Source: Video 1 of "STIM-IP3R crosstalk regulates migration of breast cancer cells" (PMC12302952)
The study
The authors delete the endoplasmic reticulum calcium sensors STIM1, STIM2 or both in human breast cancer cell lines, and examine cell migration and calcium release through IP3 receptors, the calcium release channels of the endoplasmic reticulum.

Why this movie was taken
It is the unmodified (wild-type) MDA-MB-231 recording in a set with the knockout cells. Cells carry the calcium indicator Cal-520 (brighter when cytosolic calcium rises), EGTA (a buffer that limits calcium spread) and caged IP3. A 1 s pulse of 405 nm light at 10 s (frame 500 of the original recording) releases IP3. The bath has low calcium (70 µM) to avoid entry from outside. Single grey panel, total internal reflection fluorescence, 100x objective, 50 frames per second, about 70 s in all. The field is about 53 by 44 µm (0.22 µm per pixel). The inset bar gives grey levels from 100 to 250; no clock is printed. Many file frames may be repeats.

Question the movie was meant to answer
Does the calcium signal change after IP3 is released, and if so when, where and over how large an area?

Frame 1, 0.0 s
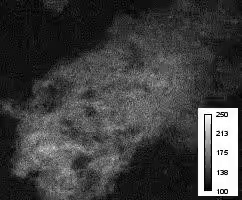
These MDA-MB-231 cells store calcium in the endoplasmic reticulum (ER), where SERCA pumps keep it far above the cytosolic level. IP3 receptors release it when they bind IP3 together with a little cytosolic calcium. In many cell types they sit in clusters close to the plasma membrane, and calcium from one open channel recruits its neighbours, giving a brief local puff. EGTA captures calcium diffusing between clusters, which favours separate puffs over a cell-wide wave. STIM1 and STIM2, intact here, sense ER calcium and normally open Orai channels when the store empties; the low-calcium bath limits that entry, so a later rise should mostly report release from the store. The flash at 10 s will test when and where these receptors respond.

For now the cells are at rest, with no IP3 uncaged. Cal-520 gives a low, grainy signal across the attached underside of a broad, spread cell or closely apposed cells, with no discrete bright spot that stands out as a puff. The somewhat brighter end probably reflects closer adhesion or more dye in the thin TIRF layer, since a single-wavelength indicator cannot establish higher calcium there. The dark patches are probably organelles that exclude dye, or membrane lifted off the glass.

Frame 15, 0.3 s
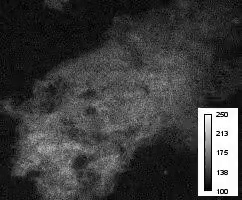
The cells remain at rest: over this 0.3 s, Cal-520 shows no local calcium rise above the flicker between neighbouring frames. In HEK cells a typical puff stays above half its height for only about 25 to 30 ms (PMC9996433), so this interval could have caught one, but it is too short to rule out rare spontaneous release. The quiet is what we would expect if resting IP3 is too low to open many IP3 receptors, while SERCA and plasma membrane pumps balance the slow calcium leak.

The whole cell dims by about 5% as the recording starts, most steeply in the first moments and including the brighter end. A fall this fast, shared by every region and slightly by the cell-free glass, probably comes from dye molecules entering a dark or bleached state under the laser rather than from falling calcium.

The dark patches, including the rounded one near the brighter end, keep their places and outlines. That fits organelles or raised membrane rather than short-lived dips in calcium, though it does not tell those two apart. The brighter end keeps its shape as it dims, so it belongs to the baseline against which the response to uncaging should be judged.

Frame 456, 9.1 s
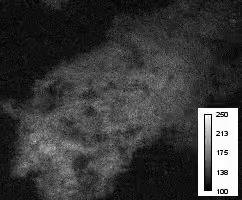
The cells are still mostly at rest before the flash: the caged IP3 is inert, and no calcium wave or standing local rise appears in these nine seconds. One spot does flare at 4.8 s, at the cell margin about 18 µm from the pointed corner. Cal-520 there roughly doubles over a patch just over 1 µm across, loses about three quarters of the rise within 0.12 s and is level again by 5.3 s. This is probably a spontaneous puff, in which a little resting IP3 let a few receptors open, although a passing bright particle cannot be excluded. In HEK cells puffs are likewise very infrequent without stimulation (PMC5702060).

The Cal-520 signal dims by a further few per cent overall, mainly in the first two seconds and most noticeably at the brighter end. Loss of dye to dark or bleached states is the likeliest cause, though a small fall in resting calcium cannot be excluded. Either way, the response should be judged against the level just before the flash.

The dark patches have kept their places for nine seconds, which strengthens their reading as structure. Cal-520 does not report how full the ER is, so the store's readiness will show only once IP3 is freed.

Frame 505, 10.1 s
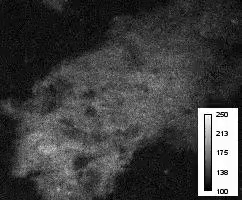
The flash has just begun, and the cells' IP3 receptors are not yet releasing calcium in any local way the movie resolves. What does change is the whole field: between 10.0 and 10.1 s, Cal-520 brightens by about a tenth in every part of the cell at once, with no source and no moving front. The cell-free glass brightens by a similar fraction. Recordings of the STIM knockout cells step up at the same moment. This is probably the violet light itself, adding some glow and reviving dye that had gone dark, rather than calcium. A small early calcium component cannot be excluded, but release from scattered clusters would hardly lift the whole cell evenly within 0.1 s.

A first 0.1 s without puffs is plausible. Light frees IP3 gradually over the 1 s pulse, and work on purified receptors and other cells indicates that a channel opens only once all four subunits have bound IP3, with calcium then promoting opening. In HEK cells the first puff followed photolysis by about 0.4 s (PMC5702060). Little IP3 has probably accumulated so far, so the absence of puffs says nothing yet about how full the store is or how sensitive its receptors are.

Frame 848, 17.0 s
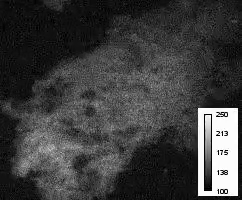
Freed IP3 has begun to open single clusters of IP3 receptors, each firing alone. The first clear rise comes at 10.7 s, about 0.7 s after the flash began, beside the dark band in the upper part of the broad cell body. A second site, deep in the body toward the dim end, fires at 10.9 and again at 12.0 s. A third, beside the small dark patches, fires at 11.2 and again at 12.4 s. At 17.0 s Cal-520 rises at the pointed corner. These patches are about 1.5 to 3.5 µm wide at half height, rise by a few tenths to a half above their surroundings, and are each confined to a single moment, so they last less than about 0.25 s.

Such brief, small, repeating rises fit puffs: calcium from one open channel recruits its neighbours, while EGTA, diffusion and pumps clear it before distant clusters respond. The return to the same places suggests fixed clusters, as in HEK cells, where puff sites stay put for many minutes (PMC5702060). A first puff within a second is close to the 0.4 s reported there.

The uniform glow that came with the flash fades within about 1 s, to a level some 6% above that before the flash, and then stays flat. No cell-wide wave forms. The lasting offset could be revived dye or a small general calcium rise; the indicator cannot separate these.

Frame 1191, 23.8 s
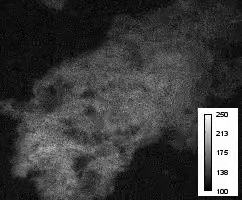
IP3 receptor clusters go on firing one at a time, and the rise at the pointed corner proves to be brief. Cal-520 at the corner is back at baseline by 17.1 s, so that event lasted less than about 0.25 s, which fits a puff and not a change in how the edge sits on the glass. A faint rise follows near the deep site at 17.7 s. A much clearer one comes at 19.0 s from a new place about 3 µm from it, where Cal-520 climbs by about half over a patch 2.5 µm wide and is level again 0.12 s later. At 23.6 s the site beside the dark band fires again, within 1 µm of the very first puff at 10.7 s.

The intervals at any one site are seconds long and irregular. That fits chance triggering, in which an IP3-bound channel happens to open and carries its neighbours with it, followed by recovery.

The smooth patches by the small dark structures at 23.8 s look like compression, not calcium. Between events the broad cytoplasm stays nearly level, so release remains local, without a sustained cell-wide rise some 13 s after the flash. IP3 evidently still reaches these receptors, and nearby ER still holds calcium to release.

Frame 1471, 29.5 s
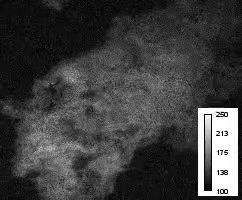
Three separate IP3 receptor clusters fire in this interval, so enough IP3 persists 15 to 19 s after the flash began. The deep site gives its strongest release so far at 25.1 s: Cal-520 rises by about 80% over a patch 2.5 µm wide and is level 0.12 s later. The same place fired at 12.0 s at about a third of this height. A cluster can therefore give quite different releases, probably because the number of channels that open together varies. At 28.9 s a weaker patch appears at the margin about 5 µm from the pointed corner, again for one moment only.

By 29.5 s Cal-520 has risen over a patch about 3 µm wide at half height, beside the large rounded dark patch near the cell margin and over 20 µm from the corner. It was at baseline at 29.3 s, so it rose within about 0.1 s, as fast as expected when channels in a cluster recruit one another.

The distant cytoplasm stays level, as expected if EGTA prevents spread to other clusters. The neighbouring margin keeps its outline, which makes membrane pressing toward the glass less likely. The dark patch stays dark next to the rise, again fitting excluded dye or raised membrane.

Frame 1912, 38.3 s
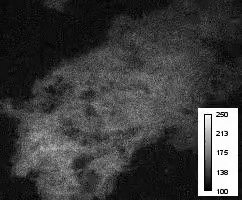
Freed IP3 still triggers brief local release some 25 s after the flash began, at both old and new sites. The 29.5 s rise near the margin has mostly gone by 29.6 s and entirely by 29.8 s, so it lasted less than about 0.4 s, which strengthens its reading as a puff. Weaker rises follow at 29.7 s a few micrometres further along, at 30.2 s near the deep site, and at 32.2 s at the site beside the dark band, which fired at 10.7 and 23.6 s.

At 35.4 s Cal-520 is raised in two patches at once, each 2 to 3 µm wide. One is the deep site, about 0.5 to 1 µm from its 12.0 and 25.1 s events; the other lies beside the dark band, less than 3 µm from the site there. They are roughly 8 µm apart, and both are near baseline 0.12 s before and after.

Separate IP3 receptor clusters probably opened and closed at each place, with EGTA, diffusion and pumps clearing the calcium. The two simultaneous patches could be chance firing, or one cluster recruiting the other despite EGTA; a single moment shows no order. A faint, broader rise at 36.5 s is less certain. The rest of the cell stays near baseline, so release remains scattered and transient rather than cell-wide.

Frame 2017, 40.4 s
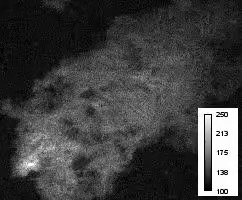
A cluster of IP3 receptors at the pointed corner has opened again, about 30 s after the flash began, and more strongly than before. A slight flicker at 39.7 s is followed at 39.9 s by a clear rise of about 60% that is over within 0.12 s. Cal-520 is at baseline at 40.0 and 40.2 s, then nearly doubles by 40.3 s and is still high at 40.4 s. The rise took no more than about 0.1 s. The patch is about 3 µm wide at half height, with a fainter halo reaching about 3 µm from its centre.

The brief openings look like false starts: a few channels open and close before one opening recruits most of the cluster. A steep peak that fades with distance fits calcium leaving a small source and being caught by EGTA. The edge keeps its outline, so membrane pressing on the glass is now less likely, also for the 17.0 s rise nearby. If this is the same site, its receptors have recovered and its ER still holds, or SERCA has restored, releasable calcium. The broad cytoplasm stays level, so release remains local. How long this opening lasts is not yet known.

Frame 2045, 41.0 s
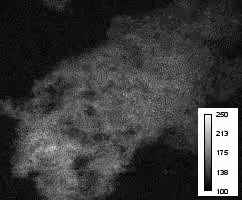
The IP3 receptors at the pointed corner kept releasing calcium for about half a second, then most of them closed. Cal-520 there stays high from 40.4 to 40.8 s, has lost most of its rise by 40.9 s and is at baseline by 41.0 s. With the onset at 40.2 to 40.3 s, the event lasted roughly 0.5 to 0.7 s, long for a puff: in HEK cells, puffs stay above half height for only about 25 to 30 ms (PMC9996433). The flat, sustained phase followed by a fall within about 0.1 s suggests that continuing release balanced removal until the flux stopped.

So fast a local fall fits diffusion and capture by EGTA, with pumps probably acting more slowly. Why the channels closed is not visible: inhibition by the calcium they released, IP3 leaving the receptors, near-simultaneous chance closing, or local ER depletion could each contribute. In HEK cells loss of bound IP3 helps to end a puff (PMC9971896). The core did not spread, and only a faint skirt, a few per cent above baseline, reaches the adjoining brighter end, so this cluster did not visibly recruit others. The unchanged edge further supports calcium release over membrane movement.

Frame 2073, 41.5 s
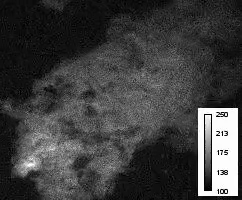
IP3 receptors at the pointed corner have probably opened again, only about half a second after the last release there ended. Cal-520 stays near baseline at the corner from 41.0 to 41.3 s, then by 41.5 s forms a bright core roughly 3 µm across in a halo 5 to 6 µm wide. The rise took no more than about 0.1 s, as expected when several channels in a cluster recruit one another.

So early a repeat makes severe local ER depletion, or lasting inhibition of the whole cluster, a less likely reason for the previous closure. Enough calcium and IP3 evidently remain, although a neighbouring cluster with rested receptors could have fired instead, since these sites cannot be separated here. The corner now gives the strongest and longest releases seen, perhaps because its receptors are denser or more sensitive, although the deep site has also fired repeatedly. The broad cytoplasm stays level, so release is still local at 41.5 s; its duration is not yet known.

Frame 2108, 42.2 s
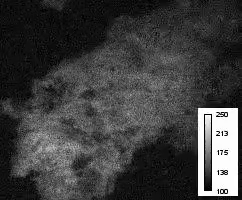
The IP3 receptors at the pointed corner are firing in a rapid series of brief releases. Cal-520 stays high there at 41.5 and 41.6 s, is back near baseline at about 41.7 s, is high again from 41.8 to 42.0 s, and has fallen by 42.1 s. Each of the two events lasted under about 0.4 s, with a gap of less than 0.25 s. Such quick refiring again argues against severe store depletion or prolonged inhibition of the whole cluster. Channels spared by the first event could reopen, or close neighbours could take turns. Both releases reach the same height as the one at 40.4 to 40.8 s, within a few per cent.

In the corner's pause at 41.7 s, the deep site, roughly 32 µm away, fires again. Its patch is about 2 µm across, lies within 1 µm of the 12.0 and 25.1 s events there, and is gone by 41.9 s. It is probably an independent puff: Cal-520 shows no rise linking the sites, and EGTA should prevent calcium travelling that far. Release remains local.

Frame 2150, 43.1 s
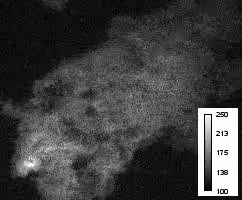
The IP3 receptors at the pointed corner paused for at least half a second, then opened together again, the fifth clear release there in about 3 s, counting the brief one at 39.9 s. Cal-520 stays near baseline from 42.1 to 42.7 s, is high by 42.8 s and is still high at 43.1 s, so the release has lasted at least about 0.3 s and rose in about 0.1 s. Its core is again about 3 µm across within a halo 5 to 6 µm wide, and the broad cytoplasm does not follow it.

The full-sized releases show no run-down: each roughly doubles the Cal-520 signal at the corner. The local ER is therefore probably resupplied between releases, by SERCA or by calcium diffusing through the ER lumen. Continued firing some 33 s after the flash also implies lasting IP3, perhaps because the caged compound is a slowly degraded analogue. The irregular gaps fit chance triggering with partial recovery better than a fixed rhythm.

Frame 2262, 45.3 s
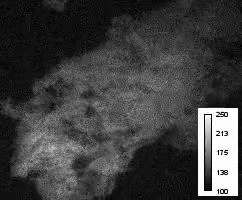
The IP3 receptors at the pointed corner have kept releasing calcium for far longer than before, then shut off. Cal-520 is high there at every moment, about 0.12 s apart, from 43.1 to 45.1 s, and has lost most of its rise by 45.2 s. With the onset at about 42.8 s, this active period lasted about 2.3 to 2.5 s. Only gaps shorter than the sampling could be hidden, so this is prolonged or very tightly repeated opening, with channels perhaps re-exciting one another, rather than one ordinary puff.

The core stays about 3 µm across and flat at about twice baseline, so near the source removal matches release. Over the first second, however, the faint skirt builds up: 3 to 4 µm out it grows by about half, and a rise of a few per cent reaches some 6 µm, into the adjoining brighter end. Local EGTA is probably being partly used up, letting some calcium escape further. At 44.1 s a separate small puff, about 2 µm across, fires in the broad cytoplasm over 20 µm away.

Such persistence weakens the idea of prompt calcium inhibition of the whole cluster. Local depletion, loss of bound IP3 or delayed inhibition could explain the ending, as could chance closure. Calcium entry is not fully excluded, but the low-calcium bath makes it less likely. At 45.3 s the corner remains about 10% above its earlier level.

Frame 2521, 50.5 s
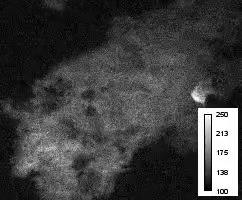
The pointed corner has not gone silent after its long release. From 45.3 to 50.5 s Cal-520 there averages about 20% above its level before 39 s and fluctuates, at the same centre as the strong events and without reaching their height. This probably reflects a few IP3 receptors opening and closing in turn, or raised local calcium left by incomplete clearance; a small change in adhesion is less likely while the edge keeps its place. Other clusters keep firing briefly: the deep site at 46.0 and 48.1 s, a spot about 3 µm from it at 47.0 s, and the margin about 2 µm from the 29.5 s site at 47.6 s.

A separate cluster of IP3 receptors has opened at the dim end of the field, about 40 µm from the corner. There Cal-520 gives a weaker brief rise at 50.0 s, is near baseline again, and by 50.5 s has roughly tripled over a core nearly 3 µm across, beside a notch in the margin. The main rise took about 0.1 s. So IP3 and releasable calcium persist 40 s after the flash.

The signal fades gradually to one side but ends abruptly toward the main cell body. This may mean the source lies in a thin process or abutting neighbour, where a membrane boundary as well as EGTA confines the calcium. The broad cytoplasm shows no wave, so release remains local.

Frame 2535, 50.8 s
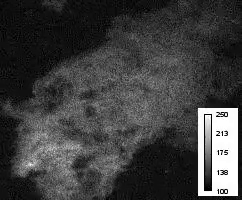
The IP3 receptors at the dim end have closed, and the calcium they released has been captured quickly. Cal-520 there falls from its strong rise at 50.5 s to about a fifth of that rise at 50.6 s and reaches baseline by 50.9 s. With onset at about 50.4 s, the event itself lasted less than about 0.25 s at any strength. The fast decay beside an unchanged notch favours a puff over membrane pressing onto the glass. If a membrane boundary confines this site, calcium could not simply dilute into the main cell body, so local EGTA probably did most of the clearing.

At the pointed corner a spot about 2 µm across brightens to a small peak at 50.7 s. It sits at the same centre as the strong releases of 40 to 45 s, at about half their height, on top of a level that was already raised. This is probably a small release from a few channels of the same cluster, in a site that has stayed restless since its long opening. No rise connects the corner and the dim end, so they probably fired independently while the broad cytoplasm stayed level.

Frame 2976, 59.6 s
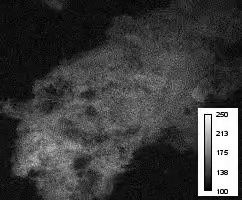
The cell is still releasing calcium locally 40 to 50 s after the flash, in frequent small events rather than strong ones. The pointed corner stays restless: Cal-520 there averages about 20% above its level before 39 s and flickers upward again and again, with higher moments near 51.2, 57.0, 58.4 and 59.0 s. A few IP3 receptors probably keep opening there without recruiting the whole cluster.

Brief puffs, each about 2 to 3 µm wide and seen at one or two moments, appear in the broad cytoplasm at 52.8, 54.2, 56.9 and 58.9 s, and near the margin by the large rounded dark patch at 59.2 s. The 52.8 s puff repeats the site that fired at 44.1 s.

The dim end changes its manner. Beside the notch, Cal-520 rises at 57.8 s and stays moderately raised until about 58.7 s, returns to baseline, and rises again by 59.5 to 59.6 s. This is the site of the 50.5 s puff, now open for longer at lower strength, as if fewer channels were active at once. The notch keeps its outline, so release is likelier than membrane movement.

No rise spreads through the broad cytoplasm. Release is therefore not declining by this point: IP3, or the sensitivity it has conferred, evidently lasts tens of seconds.

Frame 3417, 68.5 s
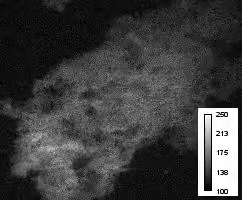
IP3 receptor clusters fire in a late burst and then quieten. At the pointed corner, single full or nearly full-sized releases, most of them shorter than 0.25 s, come at 60.0, 61.3, 61.6 and 62.2 s, with a weaker one at 62.9 to 63.0 s. The cluster can still open together 50 s after the flash, but now it closes at once instead of staying open. After about 63 s the corner settles to within some 7% of its level before 39 s.

Beside the notch at the dim end, Cal-520 is raised from about 60.7 to 62.3 s, fluctuating and at times double its baseline, then level apart from a brief rise at 65.5 s. So long and uneven a signal fits channels opening in turn. Between these, short puffs appear beside the small dark patches at 61.8 s, where a site fired at 11.2 and 12.4 s, near the margin at 63.0 s, around the deep site at 64.2 and 67.1 s, and probably within the brighter end at 64.5 s. The corner and dim end are active in the same seconds but not in step, so chance or a shared change in excitability could explain the overlap.

From 65 s events become sparse. Falling IP3, partial local depletion of the ER or receptor inhibition could each explain this. Across the movie, patches stayed local, about 1.5 to 3.5 µm wide at half height, and never became a cell-wide wave.

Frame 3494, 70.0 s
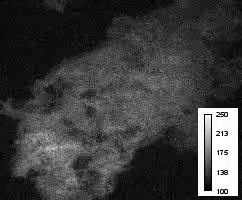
The cell is nearly quiet at the last moment shown, about 60 s after the flash, and no IP3 receptor cluster opens strongly between 68.5 and 70.0 s. Two weak rises are at the limit of what can be trusted: a faint patch at the dim end around 68.5 to 68.7 s, and a slight lift at the pointed corner at 69.3 s, about a sixth of the height of its strong releases. If real, they would be openings of very few channels. A release like the recent full-sized ones at the corner would have been obvious, although a puff much shorter than 0.1 s could slip between moments. Still, 1.5 s of quiet is too short to show that IP3 has run out or that the receptors are inhibited.

The streak inside the brighter end stays within its flicker, so it belongs to the structure of the cell. The broad cytoplasm shows no lasting rise beyond the level it took at the flash, and has drifted down by a per cent or two over the last seconds. This fits calcium removal keeping pace with any remaining leak or release, with slow dye bleaching added.

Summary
These MDA-MB-231 cells store calcium in the ER, and IP3 receptors release it when they bind IP3 and a little calcium. Nearby channels recruit one another, while EGTA discourages spread between clusters. Before the flash only one probable spontaneous puff appears, at 4.8 s. At the flash Cal-520 steps up by about a tenth everywhere at once, on cell-free glass too, probably an effect of the light on the dye; about 6% remains in the cell. From 10.7 s, clusters fire singly and briefly, mostly for less than 0.25 s, and several sites fire again after seconds. The pointed corner then fires hard: 39.9 s, 40.3 to 40.8 s, 41.5 to 41.6 s, 41.8 to 42.0 s, and without a visible gap from 42.8 to 45.1 s. It stays restless until about 63 s, with full or nearly full releases again between 60 and 62.2 s. The dim end fires strongly at 50.5 s and in longer, weaker bouts from 57.8 to 62.3 s. Events become sparse after 65 s. No wave forms, so diffusion, EGTA and pumps keep release local.

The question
Yes. Apart from the uniform step at the flash, local rises begin at 10.7 s, about 0.7 s after the flash began, close to the 0.4 s reported for HEK cells (PMC5702060). They occur at a dozen or so places: deep in the cell body, near the margins, at the pointed corner and at the dim end. Each is about 1.5 to 3.5 µm wide at half height. The corner's visible footprint is largest, roughly 25 µm², about 2% of the attached area. The broad cytoplasm drifts up by only about 2% by 44 s and returns by 70 s, so there is no wave and at most a small general rise. The same measure does find a large cell-wide climb in the STIM1-knockout recording. Puffs much shorter than 0.1 s could be missed, and part of the 6% offset could be calcium. One wild-type recording cannot show what STIM1 or STIM2 contributes.

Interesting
1. The corner stayed open for about 2.3 s at a flat height, although HEK puffs stay above half height for only about 25 to 30 ms (PMC9996433). Its receptors may be dense, slow to lose IP3 or weakly inhibited by calcium, or close neighbours may take turns. The long release is clear; the mechanism is uncertain. Full-rate recordings with source localisation and tagged IP3 receptors could test this.

2. Most sites fired repeatedly within about 1 µm, but the strongest and longest releases lay at margins, at the corner and the dim-end notch. In other cells KRAP ties puff-capable receptors to actin beneath the plasma membrane (PMC8302619), and actin-rich edges of a migrating cell might favour this. Confidence is low with so few sites. Mapping puffs against KRAP, actin and ER in many cells would help.

3. Release grew more frequent with time, from under one detected event per second just after the flash to nearly three per second 45 to 55 s later, before it thinned out. Lingering IP3 with slow sensitisation, or better-filled stores, could do this, but so could chance in one cell. Confidence is low. Many cells, no-flash controls, varied flash doses and an ER calcium indicator could separate these explanations.

